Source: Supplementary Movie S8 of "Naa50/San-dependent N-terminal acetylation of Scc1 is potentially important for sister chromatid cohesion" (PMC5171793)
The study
The authors ask what the N-terminal acetyltransferase Naa50/San does in dividing Drosophila cells. They deplete it by RNAi, alone or together with Deco, the fly version of the acetyltransferase Eco1, which modifies the cohesin subunit Smc3, and film mitosis live.

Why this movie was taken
According to the supplementary legend, it shows Drosophila S2 cultured cells 72 h after deco RNAi alone, one of a set with control, san and double RNAi. (The figure lists san before deco, but the legend and file number both point to deco.) Cells stably express α-Tubulin-mCherry (microtubules) and GFP-Histone H2B (DNA/chromosomes). Three panels, apparently: left, tubulin in grey; middle, histone in grey; right, merge with tubulin red and histone green. Images are maximum projections of 5 planes 0.8 µm apart, taken every 30 s. The printed clock runs from 00:00:00 to 04:00:00, read as h:min:s; the methods state 2 h of filming, but 481 frames at 30 s fit 4 h. No scale bar is visible in the two frames checked.

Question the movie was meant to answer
How do the chromosomes and microtubules behave over time in a cell depleted of Deco?

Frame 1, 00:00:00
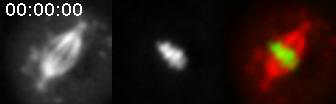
This S2 cell is in a metaphase-like state: α-tubulin-mCherry shows a bipolar spindle with thick microtubule bundles converging on two poles, and H2B-GFP shows condensed chromosomes gathered across its middle. The bundles are probably kinetochore fibres, and the small tubulin foci beyond each end are probably centrosomes.

Normally, cohesin rings hold sister chromatids together from S phase. Eco1-family enzymes such as Deco acetylate Smc3, which protects the rings from being released. Cohesion lets sister kinetochores attached to opposite poles resist each other's pull, and that tension stabilises correct attachments. Once all kinetochores are attached, the spindle checkpoint is satisfied, separase cleaves cohesin, and the sisters part together at anaphase.

Deco RNAi tests what happens when cohesion may be too weak for that pull. Sisters could come apart early, leaving single chromatids that wander between the poles and keep the checkpoint active.

Here, the chromosomes form one compact, slightly lumpy mass at right angles to the spindle axis, with no obvious chromatids scattered toward the poles. This cell has therefore managed to build a spindle and congress its chromosomes, perhaps with residual Deco or enough remaining cohesion. Individual sisters are not resolved, so the frame cannot show whether cohesion is intact, nor how long the cell has been in mitosis.

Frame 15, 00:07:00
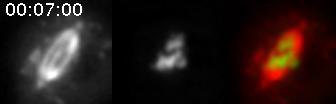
The cell enters what looks like anaphase: its metaphase plate comes apart within about a minute. For the first five and a half minutes the chromosomes stay aligned and pack into a smoother, tighter bar while the spindle shortens by nearly a tenth, so sisters are probably still linked and resisting their fibres. By 6:00 H2B bulges toward one pole, and a minute later the chromatin lies in two main groups: a smaller, dimmer one toward that pole and a larger, irregular one toward the other, with a further lobe at its side. The spindle has begun to lengthen again, though only slightly.

Sister linkage has probably given way across the whole plate at once, as when separase cleaves cohesin. Cohesin weakened by Deco loss could instead have failed under tension with the checkpoint still on, but single chromatids might then leave the plate and wander, as they do for two hours in this study's San and Deco co-depletion movie. The ragged, uneven groups do not favour that, because a control plate in the same study also becomes a rough clump as it splits. Whether the chromatids stay at the poles should decide.

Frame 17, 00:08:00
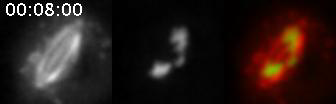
The chromatids keep moving poleward in both directions, so the split now looks like two opposed sets under traction. By 7:30 one H2B mass has withdrawn toward its pole as a compact block. A lobe that had seemed part of it is instead strung toward the opposite group, and by 8:00 most of that chromatin has merged with the group, which has also moved outward. The two sets now carry nearly equal H2B, so the inequality at 7:00 was largely chromatin still caught in transit.

A smaller piece lags along one side of the spindle, near the compact mass. It could be a chromatid with merotelic or lost attachment, or arms still linked to a sister; the histone signal cannot separate these.

Tubulin at the spindle ends dims while long fibres still span the gap, and the spindle outline lengthens by roughly a tenth in this minute. Pole separation has therefore started together with chromatid movement, which strengthens the anaphase reading. Cohesion loss with the checkpoint still on would also send chromatids poleward at first, so whether they stay there remains the test.

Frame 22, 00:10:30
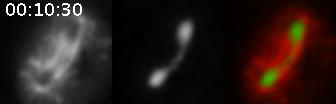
The cell carries its two chromatid sets on to opposite poles, and they stay there as similar smooth ovals with nearly equal H2B. They do not wander back, as anaphase predicts and as loose chromatids under an active checkpoint would not.

Separation is not clean. The lagging piece trails from one set and, as the sets move apart, thins and dims into a strand that by 10:00 runs almost continuously to the other. This chromatin bridge could be a merotelic chromatid pulled from both sides, or sister arms still joined by tangled or unfinished DNA. Weak cohesion could encourage merotely, but one bridge does not show that Deco loss caused it.

From about 9:00 the tubulin bundles near the poles thin and clear around the chromatin, while bundles persist between the sets, one alongside the bridge. Kinetochore fibres are probably shortening as a central spindle assembles. The spindle outline also lengthens by more than a tenth, enough to account for about half or more of the extra distance between the sets. Anaphase A and B therefore overlap here, as they do in most S2 cells (PMC3080273). No furrow is evident yet.

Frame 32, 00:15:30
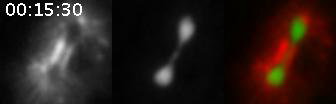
The cell moves from anaphase into telophase, replacing its pole-to-pole fibres with a compact central spindle. From 11:30 tubulin concentrates into a thick midzone bundle, with a thinner one near the chromatin bridge. By 14:30 the thinner bundle has lost much of its poleward extent, and both are short and close together. Antiparallel microtubules are probably being crosslinked and bundled as the rest of the spindle disassembles. Tubulin haze beside the midzone also recedes, which suggests that a furrow is drawing the bundles inward, though no membrane marker confirms it.

The chromatin sets barely separate further, so poleward movement is essentially over. The bridge persists, changing from a curve to a thinner, straighter strand, while the masses become fuller but taper toward it. It is probably taut, with furrow constriction perhaps straightening it. Fuller masses could reflect early decondensation or rotation. An unresolved bridge could now obstruct abscission; its cause remains open.

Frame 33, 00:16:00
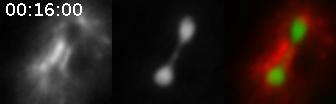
The cell holds its telophase arrangement over these 30 seconds. The two H2B masses keep their positions and tapered shapes, and the chromatin bridge still joins them without a visible break. Whatever pulled the chromatids apart is no longer separating them, and the bridge has neither snapped nor been resolved.

The midzone tubulin remains in two bundles, with the thinner one lying along the bridge. The thicker bundle is slightly less intense at its brightest part and joins more continuously with the tubulin near one chromatin mass. Microtubules could be growing back from that side into the midzone, or the bundle could simply have tilted or shifted within the projected planes. One 30-second step cannot separate these, so I would not call it remodelling yet. The bundles have not clearly drawn closer together, so this interval adds no evidence of further furrow ingression.

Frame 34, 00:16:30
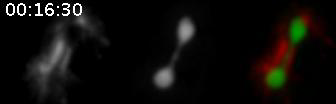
The cell stays in telophase, with its two chromatin sets parked and the H2B bridge still unbroken between them. Tubulin-mCherry looks much dimmer, but the cytoplasmic haze and background fall to near black in the same 30 seconds and H2B dims slightly too, so this is probably a change in imaging or display scaling and not microtubule loss.

Beneath that drop, the midzone keeps its organisation: the thicker bundle and the thinner one along the bridge hold their positions and spacing. The thicker bundle still runs into a tubulin focus beside one chromatin mass. That link, uncertain at 16:00, has now lasted another frame, which makes a momentary shift less likely but does not show new growth; the focus could be a centrosome or a cluster of microtubule ends. The persistence of both bundles suggests a stable, crosslinked central spindle. With no narrowing of the midzone and no thinning of the bridge, there is no sign yet of progress toward abscission.

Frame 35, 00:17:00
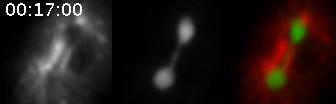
The cell is still in telophase, and tubulin-mCherry and the cytoplasmic haze return together to about their earlier brightness. Microtubules could hardly vanish and regrow into the same pattern within a minute, so the dip at 16:30 was an imaging or display effect, not depolymerisation.

Both midzone bundles keep their length and spacing, and the thicker one still runs into the focus beside one chromatin mass. The H2B masses have not moved and the bridge is unbroken; it looks marginally fainter, but no more than frame-to-frame variation.

With the haze back, a tubulin-poor pocket stands out again beside the thinner bundle, while diffuse tubulin remains on the other side of the midzone. Its upper part coincides with one chromatin mass, and it has been about as dark since 13:30, so it is weak evidence for a furrow cutting in from one side. A vacuole or other organelle that excludes tubulin would explain it equally well, and a similar dark region lies beside the spindle in this study's San RNAi movie. Furrow ingression, and any role of the bridge in it, cannot be judged here.

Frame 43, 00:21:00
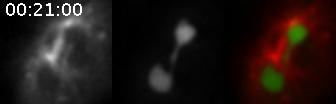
The daughter chromatid sets now begin to look like re-forming nuclei. The H2B mass at the far end of the bridge from the tubulin cap grows and dims, with a notch beside the bridge from about 19:00. A tubulin-poor hollow emerges there, while tubulin arcs over the other mass, which widens. Decondensation and nuclear envelope reassembly would probably explain this, though focus shift could contribute to the dimming.

The central spindle also remodels. Its thicker bundle shortens and ends in a focus that brightens until about 19:00, then fades somewhat, and draws away from the adjacent nucleus toward the midzone. Microtubules could be compacting toward a midbody, or clustering at a displaced centrosome. The second is quite possible, because in one of this study's control cells both tubulin foci travel from the outer poles to the midzone side of the daughter nuclei after anaphase. The thinner bundle largely fades, so the bridge loses most of its visible tubulin but persists, weakest near the expanding mass; a break is not established. The tubulin-poor pocket beside the bridge has not deepened, so it still gives no sign of furrow ingression.

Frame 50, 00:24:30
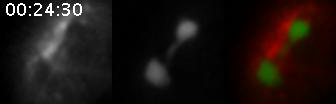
The cell loosens its compact midzone bundle into a longer, more even band of microtubules beside the two nuclei. Until about 22:30 α-tubulin-mCherry still peaks in a sharp focus at the bundle's end. That focus keeps drifting toward the midzone, broadens and fades, while the arc over the farther nucleus draws in to become the band's other end, and the gap between them fills. By 24:00 the band's brightest point has switched to that end. The dense, narrow rod expected of a maturing midbody does not form in these minutes, so my suggestion at 21:00 that microtubules were compacting toward one is weakened. Mitotic crosslinking is probably relaxing, with the foci at the two ends perhaps being centrosomes that have moved inward, though tilt or focus drift could contribute.

The notched H2B mass first rounds up, then becomes more tapered toward the bridge; the other mass also becomes rounder, consistent with continuing nuclear re-formation. Their separation barely changes. The bridge persists, faint near the tapered nucleus, and now bows slightly, so it may be less taut. No tubulin-free gap cuts the band, so completed division is not evident, but without a membrane marker cytokinesis failure cannot be concluded.

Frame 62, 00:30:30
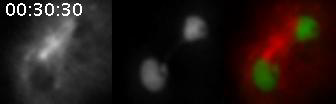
The daughter nuclei keep rebuilding while the chromatin bridge between them thins. The larger H2B mass swells into a smooth oval and both masses now sit in clear tubulin-poor hollows, as expected if re-formed envelopes exclude tubulin; the smaller one becomes lobed. The nuclei also move modestly apart, by about a fifth.

The bridge is still a continuous, bowed strand at 28:30. At 29:30 a small H2B knob appears at its base beside the larger nucleus, and by 30:30 only a faint thread remains. Bridge chromatin may be stretching and partly retracting into the knob, which could be a nuclear bud or the start of a micronucleus. Focus drift could also dim the strand, and the remaining thread means a break is not established.

From 27:30 the tubulin band broadens and splays, then by 30:30 a brighter streak ends in a focus near the larger nucleus. This could be interphase reorganisation around a centrosome, or remaining central-spindle bundles gathering again. It is broader than a typical midbody, and no clear division between daughters is visible.

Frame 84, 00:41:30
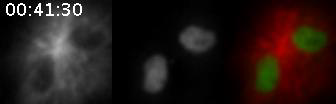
The daughter nuclei complete much of their return to an interphase-like state. The smaller H2B mass swells and dims until the two are similar in size, and an H2B-poor patch grows clearer inside it, probably a re-forming nucleolus. The knob on the other nucleus becomes a hook by 32:30 and merges into its outline by about 36:00, so a micronucleus from it, which I raised earlier, now looks unlikely. The bridge is no longer continuous after about 31:00; only a short stub trails from the knob-free nucleus for a few minutes more. The strand has probably broken or retracted as the nuclei reached their greatest separation near 32:30, although a thread below detection could remain, and a very faint speck persists near the nucleus that carried the knob.

The tubulin streak sharpens into a short, straight rod between the nuclei and holds until about 38:30. It could be a late central-spindle or midbody remnant. By 41:30 it gives way to microtubules radiating from one centre, as the nuclei draw closer again. Centrosomes may nucleate this array, or midzone remnants may be reorganising. Centrosomes also gather between the daughters in one of this study's control cells, so an aster flanked by two nuclei does not by itself show shared cytoplasm. With no visible gap, failed cytokinesis and closely apposed daughters both remain possible.

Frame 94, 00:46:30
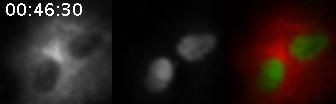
The two daughter nuclei move closer together, and the one that carried the knob changes its orientation or shape. Until about 44:00 its H2B is fairly even. From 45:00 the half nearer the aster becomes a brighter oval, leaving a dim crescent at the far end. The tubulin-poor hollow still spans both parts, so the crescent is probably still inside the nucleus. Tilting or folding that stacks chromatin in depth fits best; local recondensation is possible, but a switch within a minute or two on one side makes it less likely.

The aster's radiating fibres become less distinct as tubulin gathers into a compact wedge in the cleft between the nuclei, beside the changing one. Motors on these microtubules could be drawing in and turning both nuclei, as dynein does in other cells. The other nucleus elongates too. The faint H2B speck persists, so some bridge chromatin may remain. Still no gap separates two tubulin territories, which keeps failed cytokinesis plausible but unproven.

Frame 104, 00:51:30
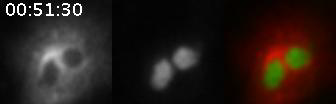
The second nucleus now repeats the change seen in its sister, so the two are probably responding to one cell-wide process. From 47:30 its H2B brightens on the aster-facing side while the far end fades into a narrowing tail, almost gone by 51:30. The first nucleus gradually loses its dim crescent. Both end smaller in outline and more even, closer together than before, and their tubulin-poor hollows shrink too, so the nuclei themselves have changed shape or tilted. The total H2B signal of each does not fall as its outline shrinks, which fits chromatin stacked in depth and argues against part of the nucleus simply leaving the imaged planes. The shared response weakens local recondensation as an explanation.

Tubulin spreads from a wedge into an arc over both nuclei, and the surrounding haze draws in, most clearly by 51:30. The tubulin signal over the nuclei rises by roughly half, as expected if more cytoplasm now lies above and below them. The cell is therefore probably becoming less spread and thicker, letting flattened nuclei stand upright, while microtubule motors could also pull them toward the arc. The shared arc, with no dividing gap, is compatible with one binucleate cell without proving it.

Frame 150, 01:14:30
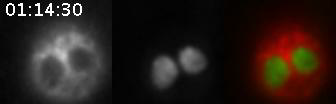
The cell settles into what looks like one rounded cytoplasm holding two interphase nuclei. The nuclei first stay compact, and the one that carried the knob narrows further until about 55:30. Both then broaden, most clearly from 1:03:00, into similar ovals whose H2B is somewhat dimmer, and their tubulin-poor hollows widen with them. The earlier shrinkage was therefore reversible, which fits tilt or shape change; the regrowth probably adds nuclear import and chromatin decondensation, although turning flat to the imaged planes could contribute.

The tubulin arc is densest around 55:30, then loosens into a mesh that wraps both nuclei and runs between them, leaving a small bright patch in the cleft at 1:14:30. Microtubules are probably dispersing from one shared organising region.

From about 56:00 the haze around both nuclei has a compact common outline, which becomes rounder from about 1:07:00, supporting the idea of a less spread cell. With no furrow or tubulin-free gap, failed cytokinesis or a regressed furrow is now the stronger reading, but only a membrane marker could prove it. The bridge need not be the reason: a control cell of this study, with no visible bridge, also ends with two nuclei inside one rounded outline. In other work S2 cells kept flattened on concanavalin A too long can have trouble with cytokinesis (PMC3080273), though how these cells were plated is unknown here.

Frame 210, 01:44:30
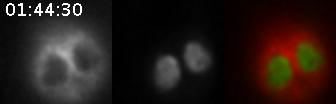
The cell stays in interphase with its two nuclei side by side, and neither nucleus shows chromosome condensation or envelope breakdown. The nuclei separate slightly while keeping their own tubulin-poor hollows, so they are not fusing.

Inside one nucleus, an H2B-poor patch becomes clear from about 1:19:30 and persists, though its contrast varies. It is probably a nucleolus, which would fit a functioning interphase nucleus. From about 1:29:30 its sister keeps a brighter H2B region on the side facing the shared tubulin, perhaps heterochromatin or a fold; the label cannot separate these.

The tubulin mesh loses its fine texture and concentrates into a band in the cleft, continuous with tubulin capping both nuclei on one side. Microtubules probably still radiate from a shared organising region and may help space the nuclei. Tubulin running through the cleft leaves no visible boundary there, consistent with a binucleate cell, but two tightly apposed membranes could be hidden by blur.

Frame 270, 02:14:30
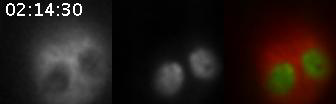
The cell stays in interphase with two separate nuclei, and neither shows chromosome condensation or envelope breakdown. The probable nucleolus persists in one nucleus as an H2B-poor patch, and its sister keeps brighter H2B on the cleft-facing side. That pattern has now lasted about 45 minutes, which makes stable chromatin organisation somewhat more likely than a passing fold.

Both nuclei narrow, tilt and round up again by turns, while their spacing changes only slightly. Microtubules and their motors are probably nudging them while the shared array holds them as a pair.

Tubulin repeatedly forms a Y, with arms over the two nuclei and a stem in the cleft. Its junction is distinct at 1:49:30, blurs by 1:59:30, sharpens at 2:04:30 and is diffuse again by 2:14:30. The array probably keeps reorganising around one region, although focus drift or bleaching could explain the final loss of contrast. Tubulin still fills the cleft, so the binucleate reading stands, unproven.

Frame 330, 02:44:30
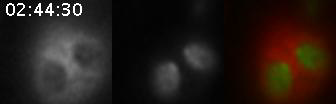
The cell remains in interphase with both nuclei intact, and its shared microtubule array keeps reorganising. At 2:19:30 tubulin sharpens into an X, with fibres running from a centre between the nuclei through the cleft. It blurs by 2:24:30, and a Y-like junction returns from 2:29:30. The loss of contrast at 2:14:30 was therefore not mainly bleaching; focus shifts or real remodelling remain possible. Fibres that seem to cross the cleft favour shared cytoplasm, although projection could overlay two cells.

The nucleus with the probable nucleolus turns its long axis or changes shape, mostly after 2:34:30. Its H2B-poor patch slowly loses contrast from about 2:25:00, though it is still plain at 2:39:30 and remains visible, smaller, at 2:44:30. Tilting probably carries it partly out of focus; without condensation, nucleolar disassembly is unlikely. The cleft-facing side of this nucleus brightens only a little, whereas its sister's bright region becomes more compact and stands out about twice as strongly. One shared tilt or change in thickness does not readily explain that difference. A heterochromatin cluster in the sister is the better guess, since nuclei in a control cell of this study carry similar bright H2B spots.

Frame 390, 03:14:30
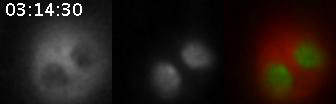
The cell stays in interphase with both nuclei intact, while the microtubule array between them keeps changing form without leaving its place. The brightest tubulin is a small patch in the cleft at 2:49:30, a band along one nucleus at 2:54:30, a slanted streak at 3:04:30, and then a diffuse wedge beside the other nucleus by 3:14:30. Microtubules are probably turning over around a loosely held organising region, although focus shifts could produce some of these forms.

The nuclei become somewhat rounder and hardly change spacing, so the forces on them look roughly balanced. One keeps a compact, bright H2B spot facing the array, whereas the other stays comparatively even. The difference persists while both nuclei shift, which further favours a heterochromatin cluster in the first nucleus over tilt or thickness, although the label cannot prove it.

Neither nucleus condenses its chromosomes. S2 cycles usually last about a day, so no return to mitosis would be expected yet. Tubulin still spans the cleft, which remains consistent with a binucleate cell.

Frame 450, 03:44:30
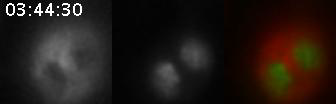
The cell remains a quiet interphase pair: both nuclei keep their spacing, and neither condenses its chromosomes nor loses its envelope. The nucleus with the compact H2B spot keeps it facing the array through 3:39:30, while its outline and the tubulin around it vary. That persistence favours a heterochromatin cluster over passing tilt, although by 3:44:30 the spot is broader and less distinct.

The other nucleus dims and blurs at 3:44:30, and its tubulin-poor hollow, already weaker at 3:39:30, almost fills in. Its sister's hollow stays clear, so this nucleus has probably shifted in depth, letting tubulin above or below it show through; chromatin loss or envelope breakdown would not be the first explanation.

The microtubule array still remodels in place. A fibre extends through the cleft at 3:19:30, tubulin then spreads into a mesh around 3:29:30, and a thick streak lies in the cleft by 3:44:30. Tubulin still spans the cleft, so the binucleate reading is unchanged and unproven.

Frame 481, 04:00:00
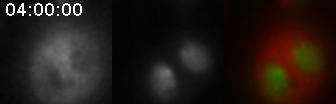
The cell ends the movie in interphase, with two intact, uncondensed nuclei and a microtubule array still shifting between them. The tubulin-poor hollow that nearly filled in at 3:44:30 is somewhat more distinct again by 3:47:00, which supports a depth shift over envelope breakdown. That nucleus becomes a smoother, tilted oval, while its sister narrows somewhat and keeps brighter H2B facing the array, so a heterochromatin cluster there remains plausible.

Tubulin spreads from a streak into a broad mesh by 3:52:00 and ends as a diffuse wedge with a stem in the cleft, probably turnover around the same organising region. Both hollows lose contrast at the end, which may be focus drift.

Overall, this Deco-depleted cell aligned its chromosomes and separated them into two sets with a lagging, bridging piece, then re-formed two nuclei that probably share one cytoplasm. Weak cohesion could explain the bridge, since three control cells of this study show none. The paired nuclei are less telling: one of those bridge-free controls also ends as an apparent binucleate cell, so neither the bridge nor Deco loss is needed to explain failed cytokinesis. One cell without a membrane marker establishes none of these links.

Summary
Kinetochore fibres pull on sister chromatids while cohesin resists. When that link ends, chromatids move poleward, the spindle becomes a midzone array and nuclei re-form. This Deco-depleted cell starts with a bipolar spindle and a compact, metaphase-like plate (0:00). H2B bulges poleward at 6:00, and the plate splits by 7:00. The two sets, nearly equal in H2B, reach opposite poles by 10:30 as the spindle lengthens, and do not return, which fits anaphase. A lagging piece becomes a chromatin bridge, still continuous at 28:30 but no longer so after about 31:00. Tubulin bundles in the midzone from 11:30 and loosens from about 22:30; a short rod re-forms between the nuclei (30:30–38:30), then gives way to one aster by 41:30. H2B masses swell and dim within tubulin-poor hollows, as expected for re-forming nuclei. From about 56:00 a common outline surrounds both. Two uncondensed nuclei remain beside a shifting microtubule array to 4:00:00, probably in one cytoplasm.

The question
The movie answers the question partly. It shows chromosome and microtubule behaviour clearly in one cell: alignment (0:00), separation (6:00–10:30), bridging and midzone assembly (16:00), nuclear re-formation (30:30), then paired interphase nuclei (1:44:30–4:00:00). I saw no chromatids scattering before the split or wandering back afterwards, unlike the San and Deco co-depletion movie, where chromatids scatter for two hours. Prolonged mitosis with premature cohesion loss is therefore not evident. Weaker cohesion remains possible, because individual sisters are unresolved and mitotic entry was not filmed. Three control cells of the study separate without a visible bridge, but one of them also ends with two nuclei in one outline. The bridge is thus the more suggestive difference, and the paired nuclei are not specific to Deco loss. One cell, without measured depletion or a membrane marker, cannot assign either.

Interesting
First, the bridge had a thin tubulin bundle beside it (16:00) and outlasted most of that bundle's signal. It could be a merotelic chromatid or linked sister DNA. The bridge is certain, its cause is not. The San RNAi movie also shows bridging chromatin for several minutes, so it is not unique to Deco. Centromere and kinetochore markers, with staining for ultrafine-bridge proteins, could separate the causes, and bridge frequency should be counted against controls.

Second, the midzone loosened before the bridge disappeared, and the nuclei ended up sharing an array. The bridge may have made a furrow regress, or furrowing may have failed independently, as it apparently did in the bridge-free control; long flattening on concanavalin A can disturb S2 cytokinesis (PMC3080273). I am moderately confident of a binucleate cell, and not of the bridge as its cause. Membrane and myosin markers, photobleaching across the cleft and laser cutting of the bridge would test this.

Third, both nuclei became smaller in outline, one after the other, as tubulin gathered beside them (45:00–51:30), then broadened by 1:14:30. Their total H2B did not fall, while tubulin over them rose and the cell's haze drew in. A cell rounding up, so that flat nuclei tilt or thicken, probably explains this, with microtubule motors a possible addition. Confidence is moderate because of the shallow stack. Full-depth imaging with a lamin marker, with and without microtubule depolymerisation or dynein depletion, would help.

